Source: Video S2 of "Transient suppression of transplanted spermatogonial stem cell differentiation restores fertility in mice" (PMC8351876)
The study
The authors transplant testis cells from donor mice into the seminiferous tubules of host mice lacking their own germ cells, and follow the fate of the donor spermatogonia over time.

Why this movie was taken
It is part of the intravital imaging of donor cells early after transplantation. Donor cells came from 5-7-day-old GFRα1-EGFP pups, so GFRα1-expressing undifferentiated spermatogonia carry EGFP (bright on grey). Such cells can be single or joined in groups (syncytia) by intercellular bridges; the bridges are not labelled. The host is a 3-month-old Kit W/Wv mouse, kept under anaesthesia. Single panel, wide-field epifluorescence, one frame per 30 min, filmed for about 4 days from day 4 after transplantation. The clock gives elapsed time as day:hour:minute (the first frame shows only 00:00). Brightness and contrast differ between the first and last frames. No scale bar is visible in those frames. The paper does not name the dark winding bands.

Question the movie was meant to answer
How do individual donor spermatogonia, and any groups they belong to, behave over several days in the host testis?

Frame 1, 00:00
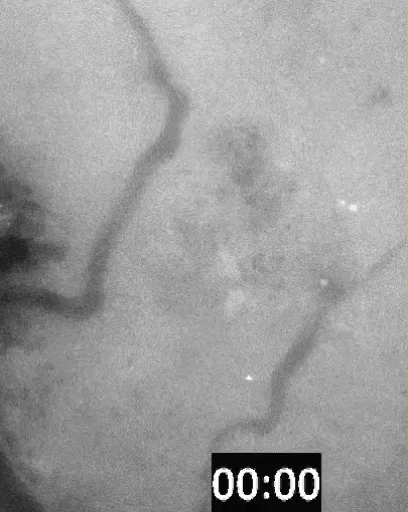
The host testis offers donor stem cells an almost vacant niche: Kit W/Wv tubules lack their own germ cells, but their Sertoli cells can still support donor spermatogenesis. From other work, injected spermatogonia start in the tubule lumen and must pass between Sertoli cells, across their tight junctions, to reach the basement membrane (PMC8282430). There, GDNF from Sertoli and peritubular cells signals through GFRα1 and RET to sustain the undifferentiated state. Cells can then migrate, divide completely into singles, divide incompletely into bridged syncytia, differentiate or die. The movie tests which of these each cell does, and whether groups stay together or break up.

At day 4 after transplantation, much of the tissue appears uncolonised, although EGFP cannot reveal donor cells that lack GFRα1. The likeliest donor cells are two soft, cell-sized patches lying close together between the two main vessels; depth blurs them, so each could hold one spermatogonium or more, and any bridge is unlabelled. The sharper points, a close pair, one at a vessel junction and one further along that vessel, are much narrower than the patches. They could be autofluorescent granules in interstitial cells, which other work reports in piglet testis (PMC3437279), or parts of donor cells. The dark bands are blood vessels, whose haemoglobin absorbs light; similar live imaging of GFRα1-EGFP testes shows them on the tubule surface (PMC4010676). One frame cannot show whether any cell has settled basally, is moving or will survive.

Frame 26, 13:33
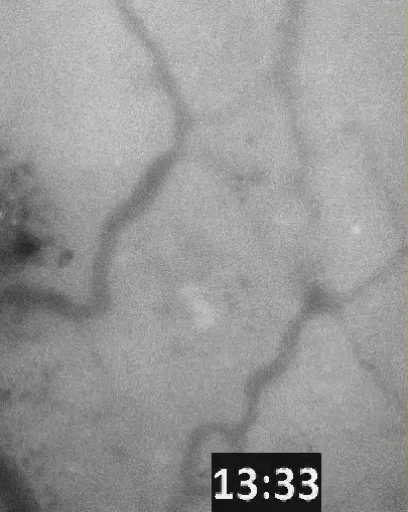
The donor cells between the vessels are already mobile and behave as one loose group. Their two patches at 00:00 open into about three bodies by clock 02:00, draw together, and show as three or four bodies side by side at 05:09. They then line up into a nearly straight band by 08:09, bend into an L by 10:54 and shorten into a compact body by 13:33. The vessels move far less, so the cells are probably migrating actively over the tubule wall while staying in contact; bridges would hold them together, but adhesion would look the same. In normal testis, GFRα1-positive spermatogonia move in this way through an array of immobile Sertoli cells (PMC4010676).

The two small points pull apart, with a clear gap by 02:00 and a wider one by 04:09. One then dims but stays visible to 13:33, while the other fades from about 05:09. The points at the vessel junction and further along that vessel are also lost, the latter gradually. They are about half as wide as a cell body, so granules carried by interstitial cells are as likely as spermatogonia. Falling GFRα1 expression would not remove a signal this fast, because EGFP has a half-life of two to three days (PMC4010676); movement in depth or focus is likelier.

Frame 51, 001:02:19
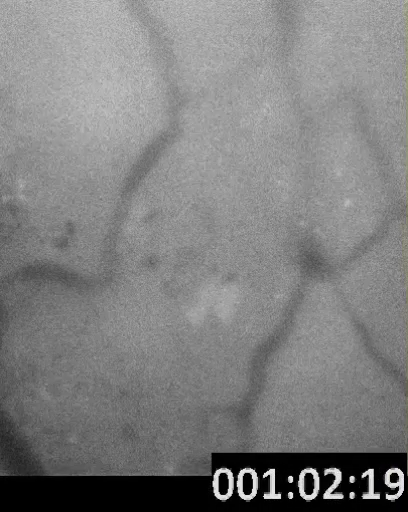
The donor group compacts, then shows itself to be four cells. It passes through a three-lobed form at clock 15:03, contracts to a small clump by 16:03, and from 20:03 to 22:03 forms a rounded block without visible gaps. At 22:33 to 23:03 it opens into four separate, similar-sized bodies that stay within about a cell width of one another, and it is again a lobed cluster by 001:02:19. Four equal cells that gather and spread together fit an Aₐₗ-4 syncytium held by flexible bridges, but four independent cells sharing a cue or adhering would look alike. I see no division here; the emergence of four bodies is explained by unfolding of the clump.

The small point near the vessel junction persists for almost 13 hours with little displacement, nearly fading at 20:03 and then recovering. It is too small to be called a cell with confidence, and another faint point beside the lower vessel comes and goes.

The host's vessels probably redistribute blood: one branch fades, shows a dark outer segment ending abruptly at 22:03, then is continuous again by 001:00:49, while a lower loop loses contrast. Intermittent red-cell filling would explain this, although focus could contribute to the slower fading.

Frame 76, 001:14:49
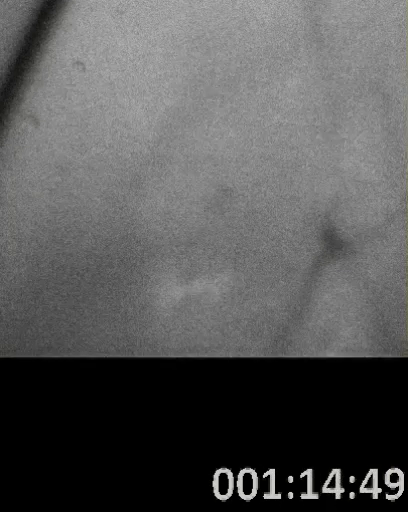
The donor group unfolds into a chain. Its four cells form a bent row at clock 001:02:49, keep that order at 001:05:19, and straighten into a line of four evenly spaced bodies by 001:06:49 to 001:07:19, joined by narrower signal. A linear row that bends and straightens without changing order is what bridged Aₐₗ-4 spermatogonia would do, although the bridges themselves are not labelled. The line stays in place to 001:10:49; a gap appears within it at 001:12:19 but is not kept, so I would not call it fragmentation.

Two small points near the vessel junction lie close together from 001:04:19 to 001:10:49, changing orientation but not parting. Near the opposite vessel several points form a tight, nearly fixed cluster. All are narrower than the bodies in the chain, so autofluorescent granules are likelier than donor cells.

A dark vessel segment ends abruptly at 001:04:19 and is continuous by 001:06:19, supporting intermittent red-cell filling.

By 001:12:49 the tissue has shifted and the vessel beside the chain is blurred, so the loss of the points says nothing about death, and the number of cells at the chain's blurred end is uncertain.

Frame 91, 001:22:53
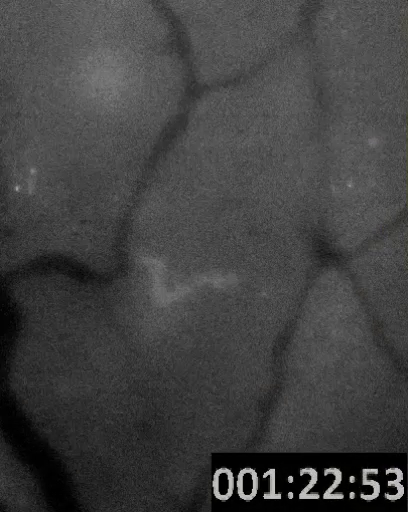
The donor group becomes about twice as large, probably because its cells have divided. At clock 001:15:49 a new arm turns from the chain's end along the nearby vessel, and by 001:18:22 the group is a clear L. Small beads also appear in the older limb, where two bodies lay before. By 001:19:52 the group covers nearly twice the area it did when four cells stood in line at 001:07:19, and about eight bodies can be made out. In normal testis, cells in a GFRα1-positive syncytium divide synchronously and incompletely, doubling its length (PMC4010676), so a step from Aₐₗ-4 to Aₐₗ-8 is the best fit. No mitotic figure or separating sister pair is resolved, and focus was poor just before, so cells arriving from deeper in the tubule remain possible. The arm's place looked empty when that region was last sharp.

The L keeps its continuous outline to 001:22:53 while its arm lengthens and folds, so the enlarged group is still mobile and cohesive.

Two small points beside the vessel junction return and move further apart, and the cluster across the vessel reappears unchanged in layout. Their small size still favours granules. Vessels and chain sharpen together, so part of the clearer beading is focus.

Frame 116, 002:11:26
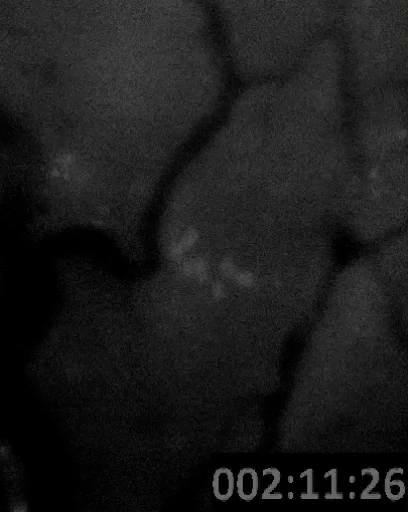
The GFRα1-EGFP cells beside the bend of the dark vessel now behave like a motile chain that is loosening. The L stays joined but changes shape through clock 002:04:52, draws into a compact zigzag by 002:07:22, then opens within about two hours. By 002:11:26 it resolves into about eight cell-sized bodies, some elongated, the ones at the vessel still overlapping. The gaps shift as well as widen, so the cells are probably rearranging actively, against vessels that drift together. This supports a chain of donor spermatogonia, plausibly an eight-cell syncytium. Its bridges may be stretching or breaking, but fragmentation is unproven until pieces move apart for good. The number of bodies does not change clearly during this time, so the loosening involves migration rather than new division.

The small points near the vessels are about half as wide as these bodies, so they may be autofluorescent granules, perhaps in interstitial macrophages. The tight cluster on the other side of the vessel persists. The clock digits dim too, so the general darkening does not show EGFP loss.

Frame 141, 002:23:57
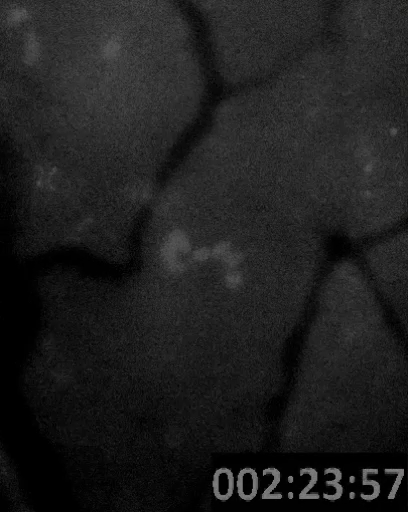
The donor group opens and regathers, while a cell from beyond the vessel probably comes up against it. Gaps alone do not prove breakup: the chain splits in two at clock 002:15:26, yet reads as one line by 002:17:56, its upper arm stretched along the vessel. Beyond the vessel, a diffuse glow beside the tight cluster gives way to two cell-sized bodies by 002:15:26. One travels toward the vessel, covering about two cell widths in an hour and a half and reaching its edge by 002:16:56, while the other moves away. They are probably motile spermatogonia coming into focus from deeper wall.

From 002:17:26 the arriving cell is replaced by a faint patch lying across the vessel, so it has probably moved under or deeper beside it. The leading body of the group's arm reaches the opposite edge, stands apart at 002:19:56, then fades too. Whether the two cells touch or pass each other cannot be resolved, so the patch is no evidence that the group shed a cell across the vessel. The remaining cells fold into a compact clump with a beaded tail by 002:23:57.

The vessel is interrupted where the patch lies, from EGFP light there or local loss of red cells. The tight cluster itself stays put, which favours autofluorescent granules.

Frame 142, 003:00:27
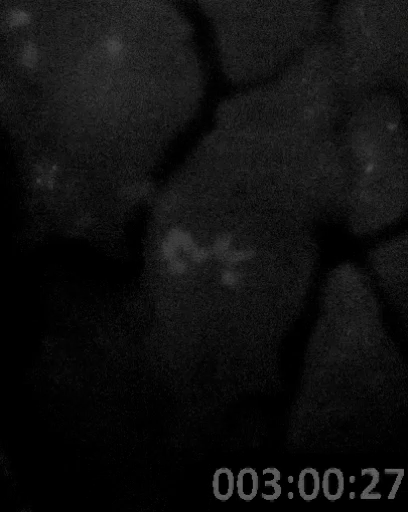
The donor group mostly holds together over this half hour while its tail keeps remodelling. The clump beside the vessel bend keeps its curved outline, so these cells barely move. In the tail, one body now extends sideways, away from the clump, and the terminal body stands apart where a curved link joined it before. Protrusion by a migrating spermatogonium would explain this, and a thinned bridge or a cell pulling free could explain the gap. Earlier gaps closed again, so I would not call this fragmentation yet.

The faint patch still lies across the vessel, with no clear advance in either direction, so the cell or cells behind it are pausing or out of focus. The cell-sized bodies far beyond the vessel and the granule-like cluster stay nearly in place, which fits slow, stop-and-go movement for the former and supports a stationary identity for the latter.

The vessels look wider and the tissue darker, even in areas without donor cells, so focus or display change is likelier than vasodilation or EGFP loss.

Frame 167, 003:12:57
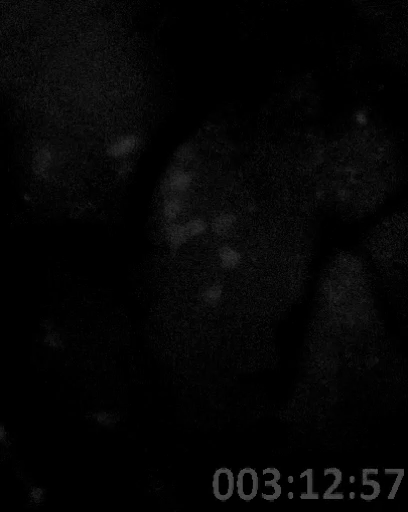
The donor group is now spreading, possibly toward breaking up. The faint leading body reappears on the group's own side of the vessel at clock 003:02:27 to 003:02:56 and is again in line with the other cells by 003:04:56, so it probably never left. After regathering into a compact clump by 003:06:57, the cells extend along the vessel and separate into a column of bodies by 003:10:57. By 003:12:57 the tail has opened into three spaced cells. Active migration pulling in different directions would do this, stretching or severing any bridges, though gaps have closed before. Seven or eight bodies are distinguishable, much as when the chain first resolved, so there is no sign of further division or of a lost cell.

The faint patch that lay across the vessel is replaced by a distinct cell on the far side at 003:07:57, which stays near that edge. It is probably the cell that came to the vessel from that side, returning to focus; a cell from the group crossing over is possible but would need the group to lose one. The vessel looks continuous afterwards, so EGFP light from the cell probably caused the interruption.

The motile bodies far beyond the vessel disappear by 003:08:57, by leaving or by focus; death cannot be inferred as the whole image darkens.

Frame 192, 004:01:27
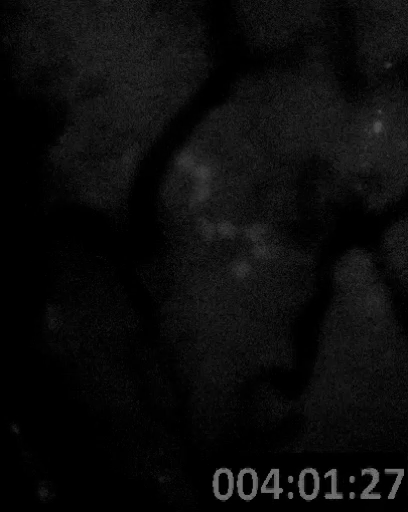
The donor group first regathers, then parts in two. The three spaced tail cells stay near one another and line up by clock 003:18:57, while the column beside the vessel packs into a block of five by 003:21:27. Its lower two cells then shift to the tail. One of them is drawn out into a thin strand that still reaches the vessel cells at 004:00:27 to 004:00:57; by 004:01:27 it has rounded up at the end of the tail and a gap of about three cell widths is left. Three cells now stand at the vessel and five in a bent chain. A stretched cell that recoils to one side is what a breaking bridge would look like, as syncytia of GFRα1-positive cells do in normal testis (PMC4010676), but loss of simple adhesion could look similar. The total stays near eight, so cells are being redistributed rather than added.

Across the vessel, the solitary cell shifts along the vessel, dims gradually and is not visible by 003:23:27. The surrounding tissue and clock digits brighten soon after, so dimming of the display cannot explain its loss. Movement in depth or death could; a switch-off of GFRα1-EGFP alone would take days to remove the protein. The granule-like points persist nearly unchanged.

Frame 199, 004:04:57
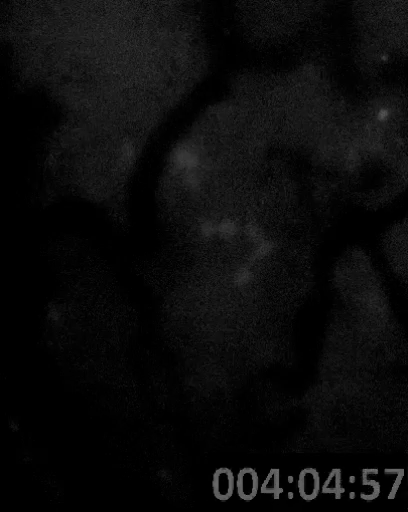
The donor group now behaves as two separately moving units, which strengthens the case for fragmentation without proving it. The three cells at the vessel draw together, from a curved row into a short, compact body by clock 004:03:57. The gap between them and the five-cell chain grows by about half, from roughly three to five cell widths, mostly before 004:03:27, then holds. The chain keeps its bent order throughout. Its cell nearest the vessel stretches sideways at 004:02:57, then is compact beside its neighbour an hour later, as a migrating spermatogonium would do when extending and retracting a protrusion. The three cells at the chain's other end close into an almost continuous line by 004:04:27. Intact bridges could hold each unit together, but adhesion would look the same.

A faint patch recurs across the vessel, so the solitary cell reported as lost there may only be out of focus. The last dimming affects tissue and clock digits too, so it does not report EGFP loss.

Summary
Donor spermatogonia colonise a host tubule whose germ-cell niche is nearly vacant. From other work, Sertoli and peritubular GDNF, acting through GFRα1 and RET, sustains undifferentiated cells there. In this movie one GFRα1-EGFP group can be followed from first to last frame. At 00:00 it is two soft patches between the vessels; by 23:03 it opens into four bodies, and by 001:07:19 these stand in a line. Between 001:10:49 and 001:19:52 the group nearly doubles in area and becomes about eight bodies, probably by a synchronous division. The chain then folds, opens and recloses (002:07:22 to 002:17:56), compacts at 003:06:57 and spreads by 003:12:57. At 004:00:57 one cell is stretched between two parts; at 004:01:27 it has recoiled, leaving three cells at the vessel and five in a chain, still apart at 004:04:57. A cell from beyond the vessel comes to its edge at 002:16:56. Smaller, sharper points are about half a cell wide and are probably granules. I saw no mitotic figure and no proven death.

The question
The movie answers the question partly. Individual donor cells change shape and migrate in stops and starts. Their group stays cohesive for more than three days while compacting, stretching and reopening, grows from about four to eight cells, and finally splits into units of three and five. This fits incomplete division followed by fragmentation, both described for GFRα1-positive cells in normal testis (PMC4010676). Neither is proven: bridges are unlabelled, focus was poor when the number rose, earlier gaps closed again, and filming ends soon after the split. Basal settlement and differentiation remain unresolved; EGFP lasts days, so its persistence cannot exclude recent loss of GFRα1 expression.

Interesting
1. Donor cells repeatedly extend along one vessel (001:18:22, 002:17:56, 003:12:57). GFRα1-positive cells in normal testis also favour vessel-adjacent tubule wall (PMC4010676). Confidence is low, with one group followed. Labelling vessels and basement membrane, then comparing cell positions with random ones across many tubules, would test it.

2. Separated cells regroup (002:15:26 to 002:17:56), yet the last split follows a stretched cell (004:00:27 to 004:01:27). Elastic bridges could recoil and then break, or independent cells could adhere and let go. The movements are fairly secure, their mechanism is not. Labelling bridges with TEX14, mixing differently coloured donors and laser-cutting between cells would distinguish these.

3. The number doubles from about four to eight in one step and then stays near eight. Confidence in the increase is moderate; arrival of cells from depth is the main alternative to division. Three-dimensional imaging with a nuclear label or cell-cycle reporter would decide, and a constitutive donor label would show whether vanished cells died.

